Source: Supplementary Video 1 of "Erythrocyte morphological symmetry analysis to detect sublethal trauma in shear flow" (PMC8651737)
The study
The authors put fresh blood from healthy human volunteers, diluted 200 times in a viscous polyvinylpyrrolidone solution (30 mPa·s), in a transparent counter-rotating shear chamber on an inverted microscope. They film the red blood cells while applying 10, 30, 40 or 60 Pa of shear stress for 300 s, and measure cell elongation and left-right symmetry.

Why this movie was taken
It is a qualitative extension of the main experiment. Cells that had been exposed to 60 Pa were then observed under a much lower shear stress, 1 Pa. The file probably includes some high-shear footage before the low-shear part, but neither the caption nor the frames say so or mark a switch. It is a single greyscale transmitted-light view (halogen lamp), with no fluorescent marker. The main recordings used a 40x objective at 10 frames per second; the settings and playback speed of this file are not stated. No clock or scale bar is visible in the supplied frames.

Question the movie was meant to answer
How do red blood cells look and behave at low shear stress after exposure to 60 Pa?

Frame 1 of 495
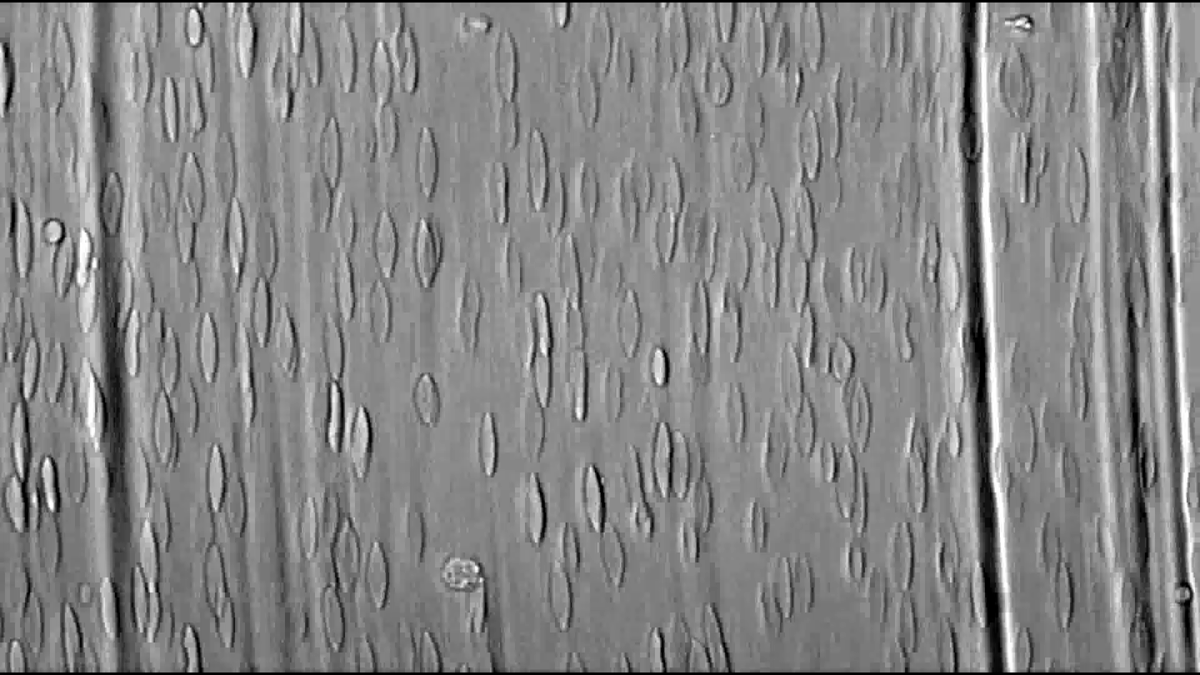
These human red blood cells are under strong shear, stretched into slender spindles that nearly all share one axis, presumably the flow direction. Each cell is a haemoglobin solution enclosed by a lipid bilayer that is anchored, through band 3 and glycophorin complexes, to an elastic spectrin-actin skeleton. At rest it is a biconcave disc with more membrane than its volume needs. That spare area lets it lengthen without much area stretch, as it must in capillaries.

In other work, cells in a medium more viscous than their cytoplasm, as here, align and elongate while the membrane circulates around the contents (tank-treading); a still frame cannot show that rotation. Skeletal elasticity normally restores the disc when stress falls. The experiment asks whether cells exposed to 60 Pa still look and behave normally at 1 Pa.

Many cells are several times longer than wide with pointed ends, so this is probably high-shear footage, although no switch is marked. The response is not uniform: some outlines are bent or lopsided, hinting at uneven deformation, though overlap or tilt could contribute. A few small cells stay nearly round, perhaps stiff or spherical ones, and the larger, granular round cell is probably a leukocyte. The long continuous streaks are probably chamber-surface marks, not cells.

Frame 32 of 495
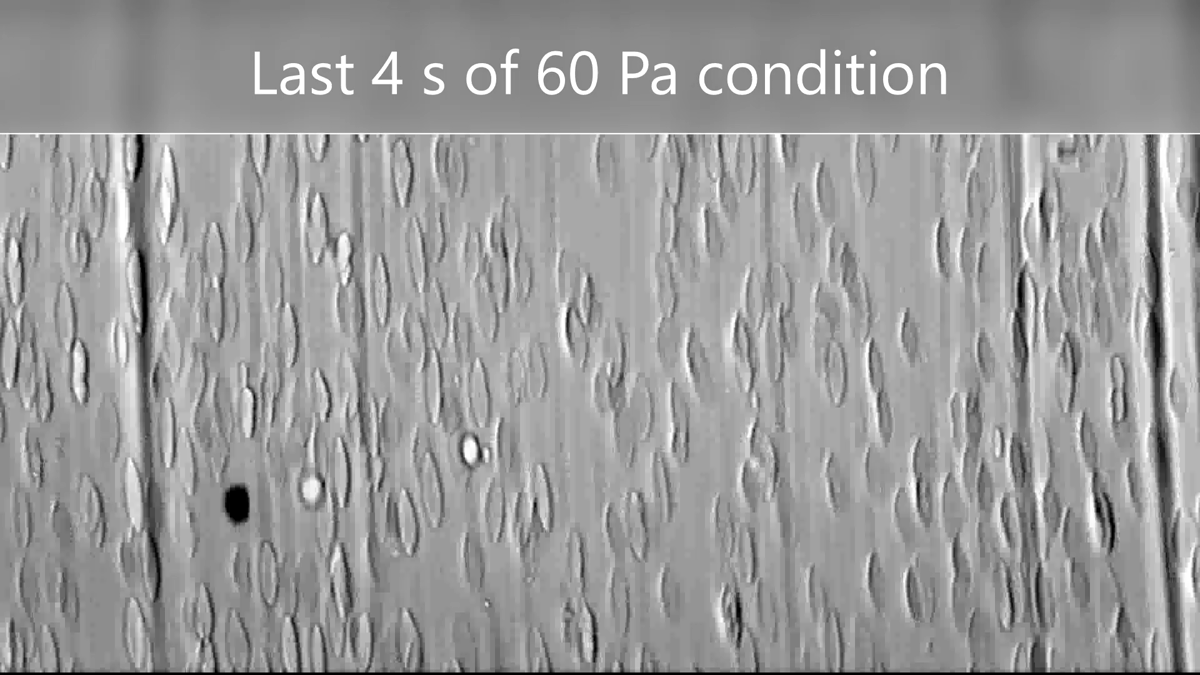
The red cells are still holding a stretched, aligned steady state, and the caption now confirms this as the last 4 s at 60 Pa, settling the earlier uncertainty. Different cells appear from frame to frame, yet the population keeps its common axis and shows no sustained relaxation. That fits a continuing balance between viscous traction, which extends each cell, and membrane-skeleton elasticity, which resists it. Variations in slenderness and contrast come and go, so they probably reflect differing cells and focus rather than a progressive response.

Several cells are lopsided, with one long side bowed and the other nearly straight, instead of forming symmetric spindles. Uneven skeletal strain or membrane buckling could produce this, but tilt and overlap could too. A few bodies stay round beside strongly stretched neighbours. They may be spherical cells with little spare membrane, or stiff cells; the solid dark one could instead be debris or a bubble. Recovery at 1 Pa has not yet been tested.

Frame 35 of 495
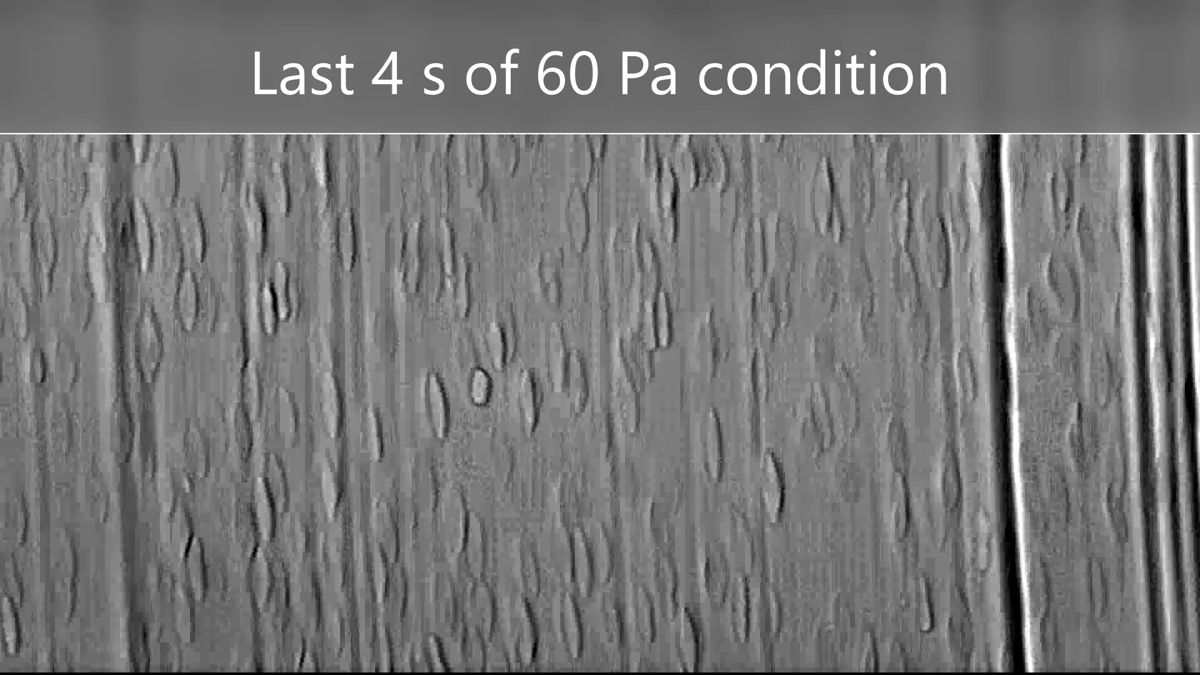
The red cells remain in the same flow-stretched state, with no sign of recoil; the caption still places them at 60 Pa. Individual cells cannot be followed, because a new set fills the view, yet these newcomers share the same long axis and similar spindle shapes. This supports a population-wide balance between viscous traction and skeletal elasticity rather than a few unusual cells. The fainter outlines accompany a change in overall image contrast, so they are not evidence of thinning or haemoglobin loss.

Lopsided cells, bowed on one side and flatter on the other, recur in this new set. That makes a chance overlap a weaker explanation, although tilt remains possible and uneven membrane strain is still a guess. One short, rounded cell sits among elongated neighbours, again suggesting that deformability or spare membrane area varies between cells. The solid dark body has left the view, which does not reveal whether it was a cell.

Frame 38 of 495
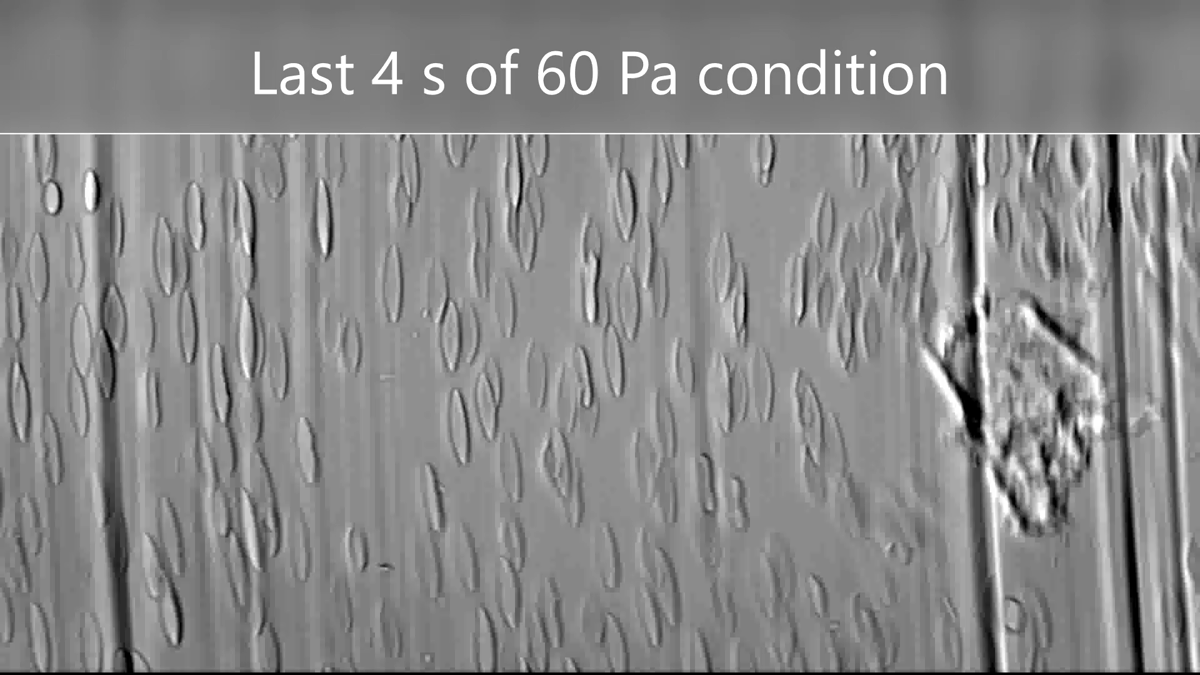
The red cells are still held in the high-shear state: another new set has replaced the last, and nearly all are again pointed spindles on the shared axis, still labelled 60 Pa. Their outlines are crisp again, supporting the earlier view that the faint ones reflected imaging rather than haemoglobin loss.

A large, angular, granular body has entered, more than twice the length of a stretched red cell. It shows no flow-aligned spindle form, so it is not a single deformable red cell. It may be a flake of foreign material, a shed epithelial cell or a clump of blood cells and platelets; the straight edges favour a flake, but this is a guess. Red cells are crowded on one side of it and sparse on another, which could mean it locally disturbs the flow, though one view cannot separate that from chance.

A few short or rounded cells persist among the spindles, and some neighbours have bent or knobbly outlines, so uneven deformation recurs, with overlap still possible.

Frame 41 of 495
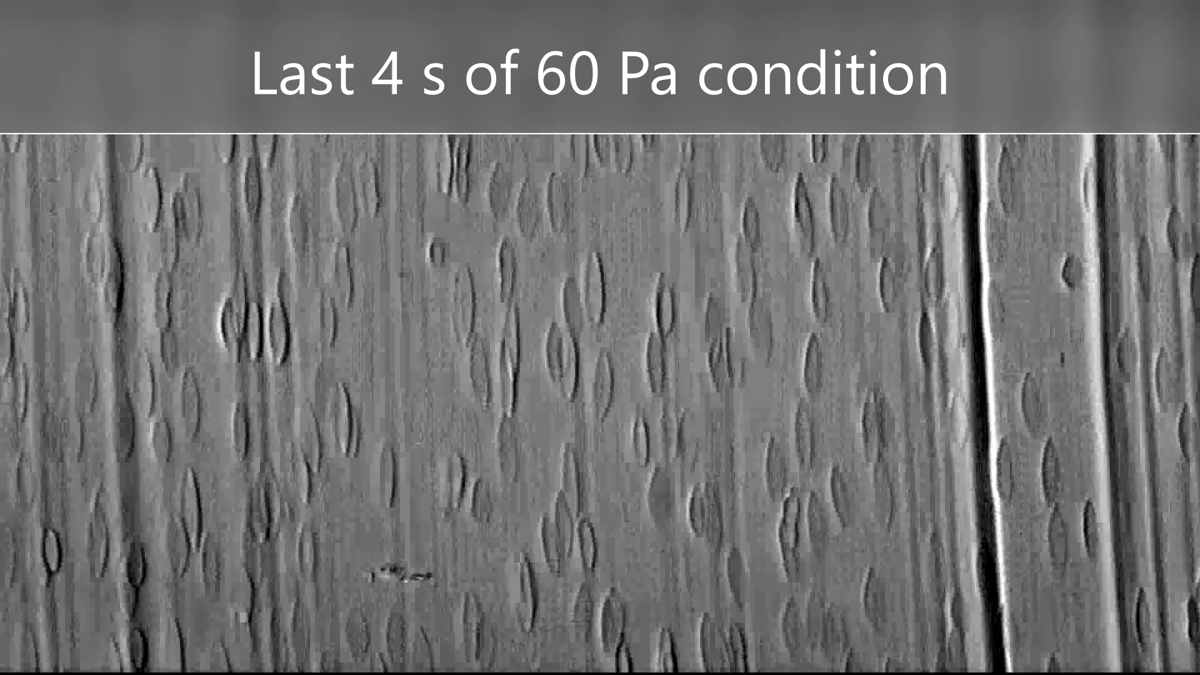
The red cells are still held at the 60 Pa steady state. Yet another set of cells fills the view, again mostly pointed spindles on the common axis, so the balance between viscous traction and skeletal elasticity persists without visible recoil.

The large granular body has gone. The moving fluid may have carried it off, or it may ride on one of the chamber's moving surfaces; one view cannot tell. Where it lay, separate, aligned red cells now pass, and the crowding beside it has gone too. That fits a local flow disturbance or cells gathered around the body, though chance remains possible. Its passing leaves no visible lasting effect on cell shape here.

One short, rounded body still fails to stretch like its neighbours, perhaps a stiff or spherical cell. Lopsided spindles recur, but many show one dark edge and one faint edge, so shading may exaggerate their asymmetry; uneven membrane strain remains unproven.

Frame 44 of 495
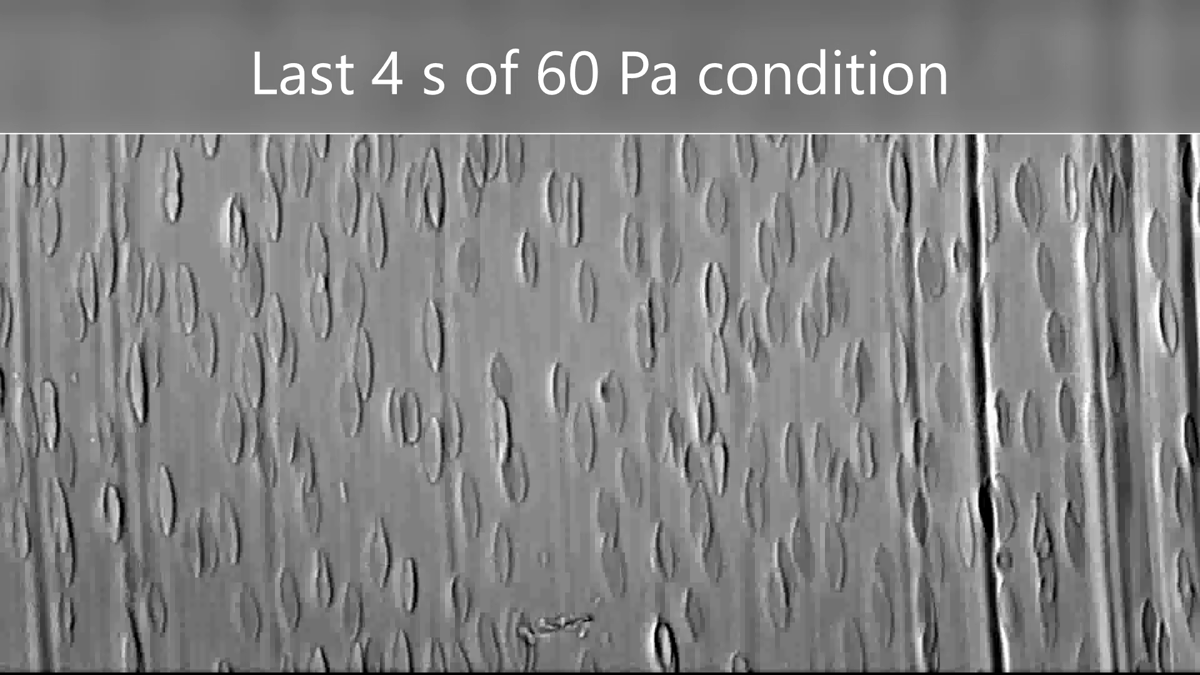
The red cells are still held in the 60 Pa steady state. A fresh set again consists mostly of spindles on the shared axis, so viscous traction and skeletal elasticity still appear balanced, with no recoil.

Several newcomers have wavy or kinked outlines rather than smooth ones. Local buckling of a membrane-skeleton under uneven load could do this, but so could two overlapping cells. Lopsided and short, rounded bodies also recur among the spindles, consistent with cell-to-cell differences in deformability.

A small, ragged clump lies across the flow rather than along it, so it is not a stretched red cell. Debris or a platelet aggregate is possible, and it need not be the similar clump seen previously.

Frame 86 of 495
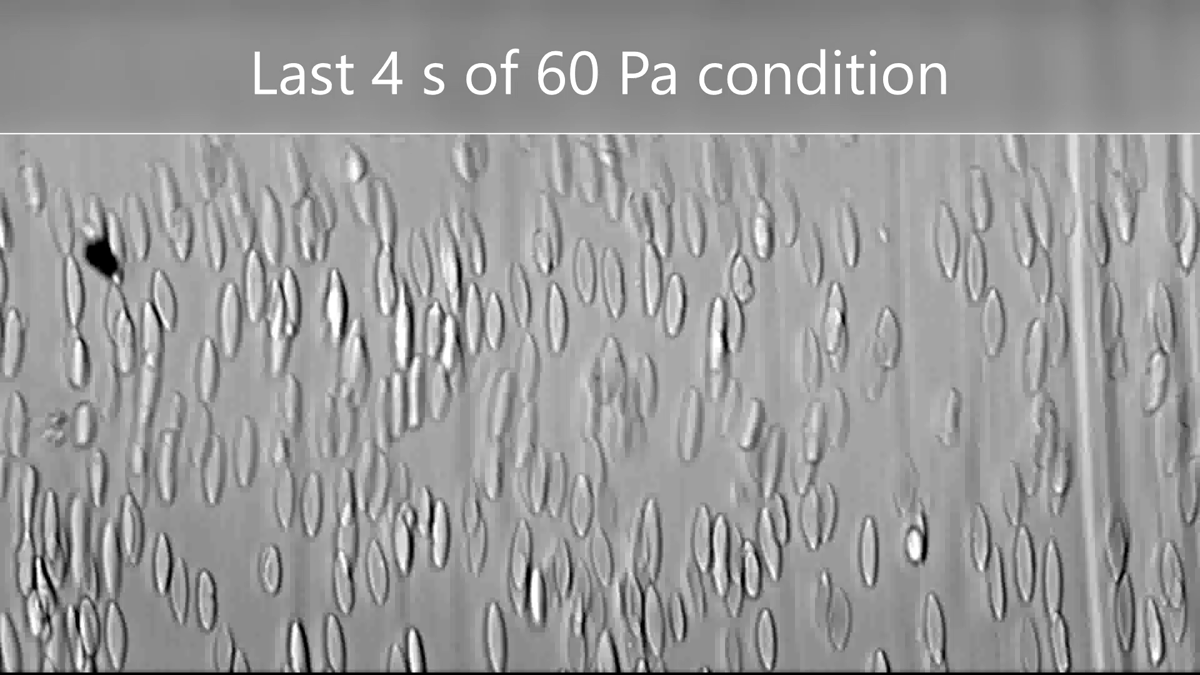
The red cells are still held in the 60 Pa steady state. Successive sets remain mostly spindles on the shared axis, with no progressive shortening or recoil, so viscous traction and skeletal elasticity still appear balanced. Crowding rises and falls between sets without an obvious loss of alignment, which suggests that the imposed flow, more than contact with neighbours, sets the stretch. Cell brightness also flips back and forth, so it is not evidence of haemoglobin loss.

Shape still varies: alongside symmetric, pointed spindles are blunt-ended, lopsided and short cells. Unequal spare membrane or skeletal stiffness could explain this, though tilt and overlap remain possible. A small granular cluster may be platelets. The solid dark, angular body near it does not form a spindle and is probably debris. A long, granular body also crossed the view, oblique to the flow and unlike any stretched red cell, so it is probably debris too.

The surface streaks vanish and the same pattern returns every 13 new images, about 1.3 s if the caption's 4 s is right. That matches marks carried round by a rotating surface, so the cells pass through this stretch under steady rotation.

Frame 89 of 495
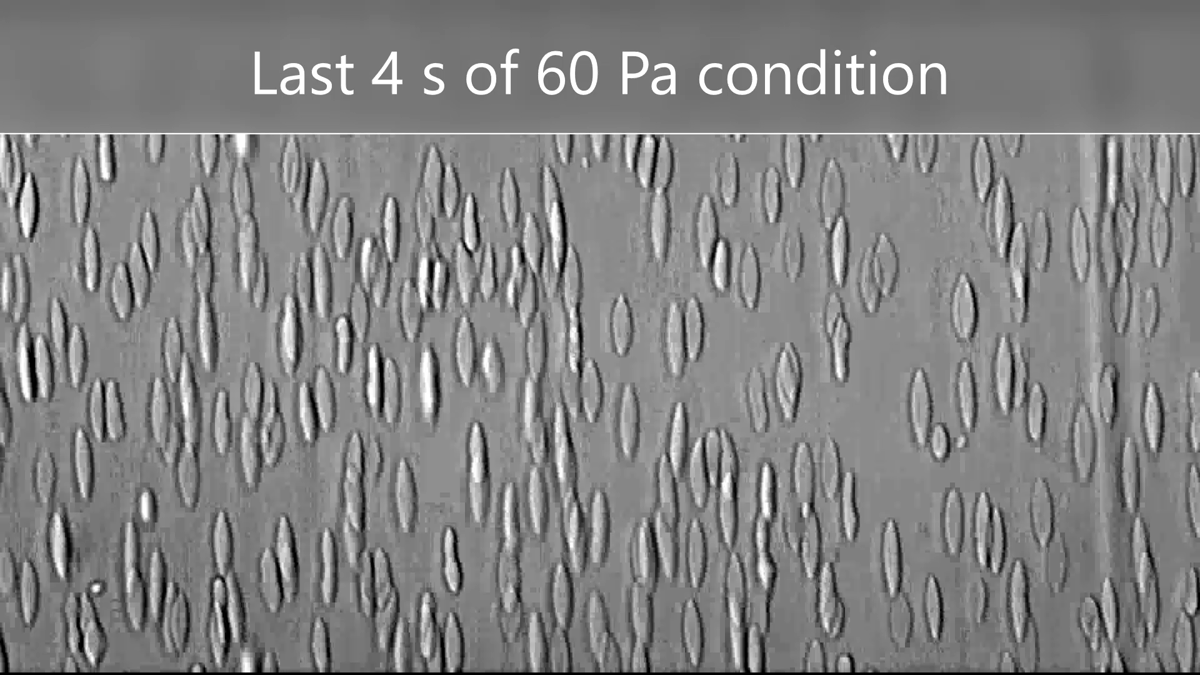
The red cells are still held in the 60 Pa steady state. The same image is held briefly, then a wholly new set replaces it, so no single cell's deformation can be followed. The newcomers are again mostly pointed spindles on the shared axis, with no recoil, which supports a maintained balance between viscous traction and skeletal elasticity. Their crisper outlines come with a change in overall contrast, so they do not show a membrane change.

A few cells still depart from this form. Some have pinched or knobbly outlines, from uneven membrane strain or overlap. One small, short oval cell has a tiny round body beside it, and another small oval barely elongates. These could be spherical or stiff cells with little spare membrane, or red-cell fragments, and the tiny body could be a platelet or a shed vesicle. No cell is seen breaking up, so shear damage remains a guess.

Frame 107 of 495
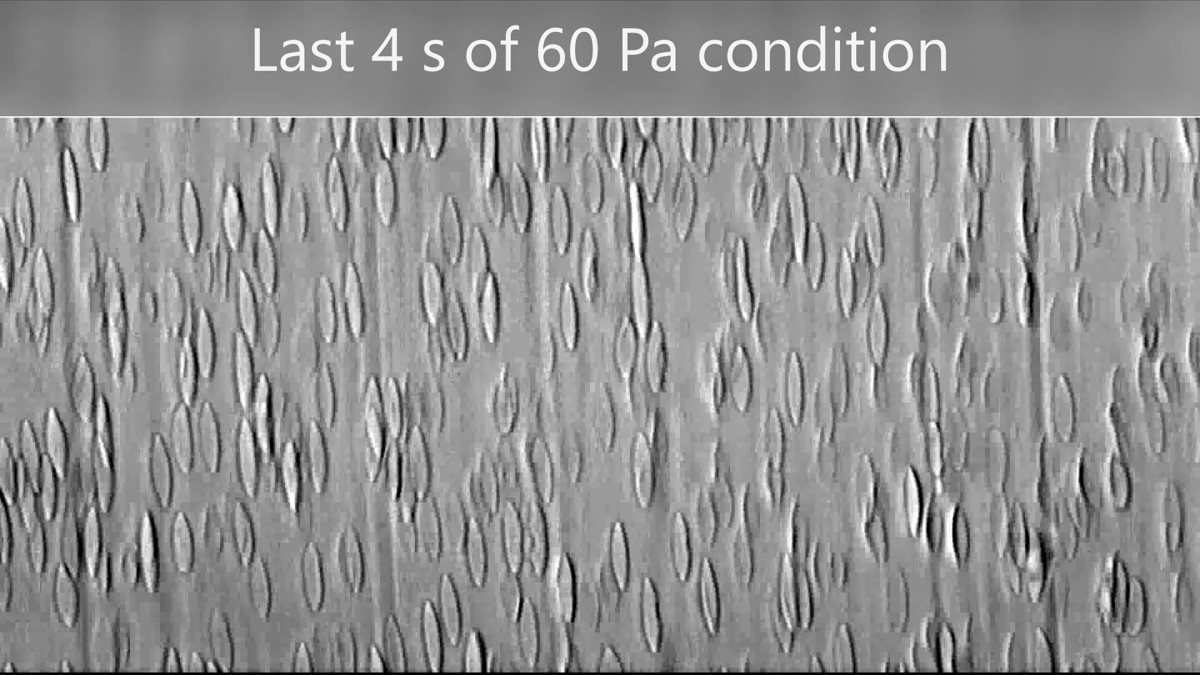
The red cells are still held in the 60 Pa steady state: each new set is mostly spindles on the shared axis, with no sustained shortening or recoil, so viscous traction and skeletal elasticity still appear balanced. The caption has begun to slide away, so the 60 Pa footage is probably ending, but the cells show no sign yet that the stress has fallen.

Midway through, the cells briefly looked blurred and drawn out, then crisp with dark interiors, and now pale again. This comes and goes across the population, which fits cells passing at different heights relative to the focal plane, not extra stretching or a change in haemoglobin content.

Many cells now show one strongly bowed edge and one faint edge. Because focus is changing too, this is weak evidence for true asymmetry; uneven membrane strain remains possible. A compact cluster among the spindles may be overlapping cells, a small aggregate or debris.

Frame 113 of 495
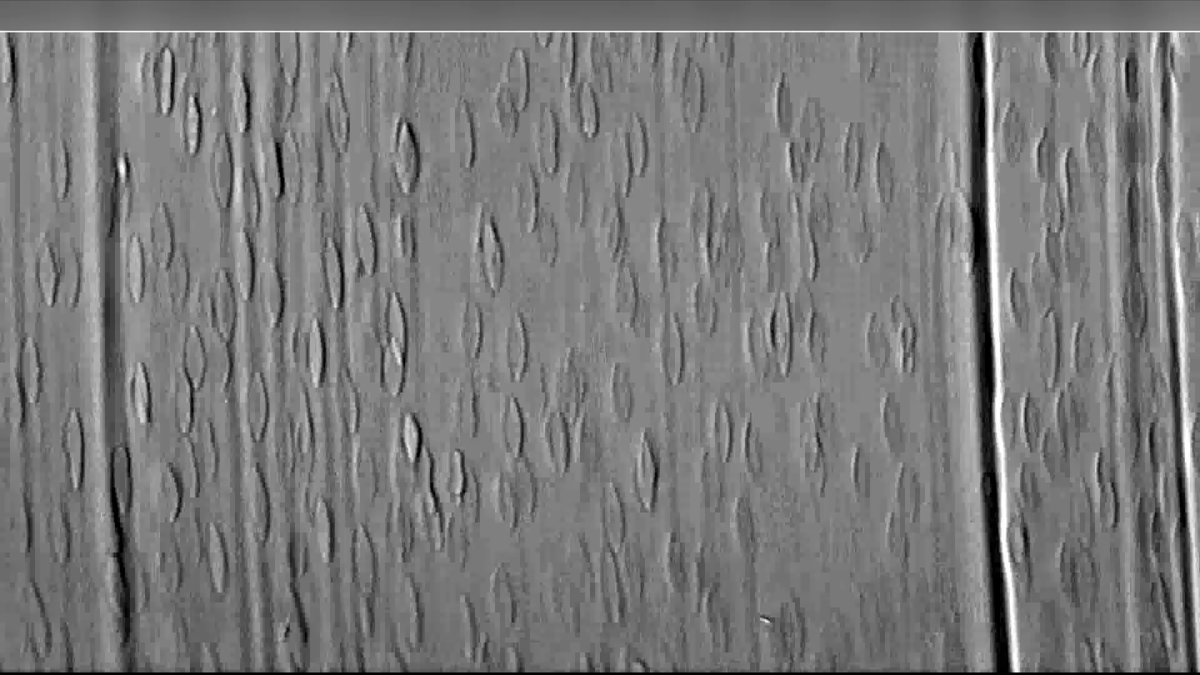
The red cells are still stretched and aligned, so the stress has probably not yet dropped, even though the 60 Pa caption has slid away. In other work, released red cells recoil within a fraction of a second, and the newest set is still mostly slender spindles.

In between, a large, ragged granular clump passed through, perhaps aggregated blood cells and platelets or foreign material. Red cells were densely crowded on one side of it, and several beside it were tilted off the common axis or looked shorter and bent. This strengthens the earlier idea that such bodies disturb the flow locally: a cell follows the traction around it, so its orientation changes where streamlines bend. Collisions or overlap could add to this. In the next set the clump is gone and the cells are sparse and aligned again, but they are different cells, so this does not show that the tilted ones recovered.

